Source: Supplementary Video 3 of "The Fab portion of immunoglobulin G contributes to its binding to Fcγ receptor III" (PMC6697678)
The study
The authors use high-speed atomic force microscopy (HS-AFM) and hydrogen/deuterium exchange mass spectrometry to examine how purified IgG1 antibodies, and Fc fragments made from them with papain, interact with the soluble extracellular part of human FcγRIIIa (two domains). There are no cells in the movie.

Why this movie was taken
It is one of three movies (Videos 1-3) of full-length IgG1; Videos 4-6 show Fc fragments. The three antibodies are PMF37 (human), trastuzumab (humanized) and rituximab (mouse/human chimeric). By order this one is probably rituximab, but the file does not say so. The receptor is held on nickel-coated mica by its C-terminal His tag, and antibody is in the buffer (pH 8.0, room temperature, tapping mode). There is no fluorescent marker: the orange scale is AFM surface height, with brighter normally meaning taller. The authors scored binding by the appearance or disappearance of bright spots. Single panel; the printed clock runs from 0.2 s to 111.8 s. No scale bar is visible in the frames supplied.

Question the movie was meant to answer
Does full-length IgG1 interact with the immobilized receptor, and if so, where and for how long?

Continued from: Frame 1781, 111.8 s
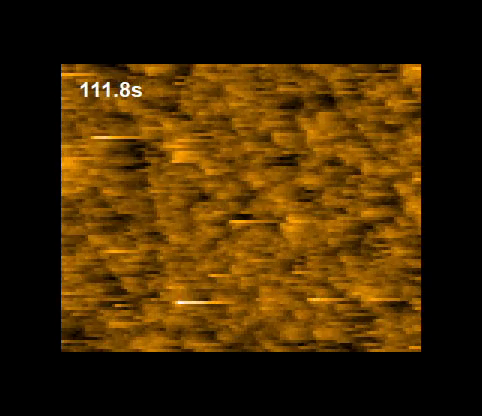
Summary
FcγRIIIa is the receptor through which natural killer cells sense antibody-coated targets. Here its extracellular domains are tethered to mica while human IgG1 PMF37, named on the title card, diffuses above; a captured antibody should stand above the receptor layer for a time. A dense, probably receptor, carpet is present from 0.2 s. Tracking fails from 1.8 to 6.6 s (with identical blank frames from 2.6 to 6.0 s) and again from 8.2 to 10.0 s, but the carpet returns, so the protein was not stripped off. From 10.2 s compact raised molecules come and go, as brief IgG1 captures would. After about 18 s the carpet slides left by about half a percent of the field width per second, so dwells must be read relative to it. Some spots last one scan (88.8 s), many one to three seconds, and a few six to ten. One low site stays raised from 32.2 to 55.2 s. Tracking fails briefly at 105 s, and contacts continue to 111.8 s. Field-wide brightness changes are height-scale or tracking effects, not mass binding.

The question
The movie answers partly. Raised molecules repeatedly appear and disappear on the receptor layer, consistent with reversible IgG1 binding. The best-timed cases are near the centre (14.4 to 15.8 s, about 1.4 s; 77.6 to 84.4 s, about 7 s), at the left border (70.8 to 80.2 s, about 9.6 s), low on the right (91.8 to 100.4 s, about 8.5 s), on the right (102.6 to about 108.8 s, about 6 s) and at 88.8 s (under about 0.4 s). Among the taller spots the median is about 1.4 s. They are scattered across the carpet, though some places are reused. Deep carpet gaps persist about as long, so duration alone does not prove binding; the raised spots differ mainly in standing out more strongly than any gap. Height alone cannot show whether Fc or Fab touches the receptor, or exclude moving receptor clusters. No receptor-only control is shown, and 1.8 to 6.6 s, 8.2 to 10.0 s and 105 s cannot be scored.

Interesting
1. Candidate dwells differ widely (under 0.4 s at 88.8 s; about 7 and 9.6 s for the captures ending near 84 and 80 s). IgG1 might make weak encounters as well as stable Fc complexes, perhaps strengthened by Fab contacts. Confidence is low to moderate, because clusters cannot be excluded. Compare dwell distributions for IgG1, Fc, F(ab')2 and deglycosylated IgG1, plus a receptor-only surface.

2. Some places are occupied repeatedly. The right site is raised at 91.6 to 94.4, 95.4 to 96.8, 100.4 to 101.6 and 102.6 to about 108.8 s, and the low site is raised from 32.2 to 55.2 s and in bouts to about 70 s. A favourably oriented receptor rebinding antibody, one flexing antibody or a receptor cluster could do this. Confidence is moderate that the places recur, low for the cause. Add competing Fc, or wash antibody out.

3. Between 36.6 and 42.4 s one tall feature alternates between two neighbouring positions, mostly one at a time. A single IgG1 may pass between adjacent receptors or swing its Fab arms. Confidence is low to moderate, since the tip could push molecules. Vary tapping force and receptor density, and compare with Fc.

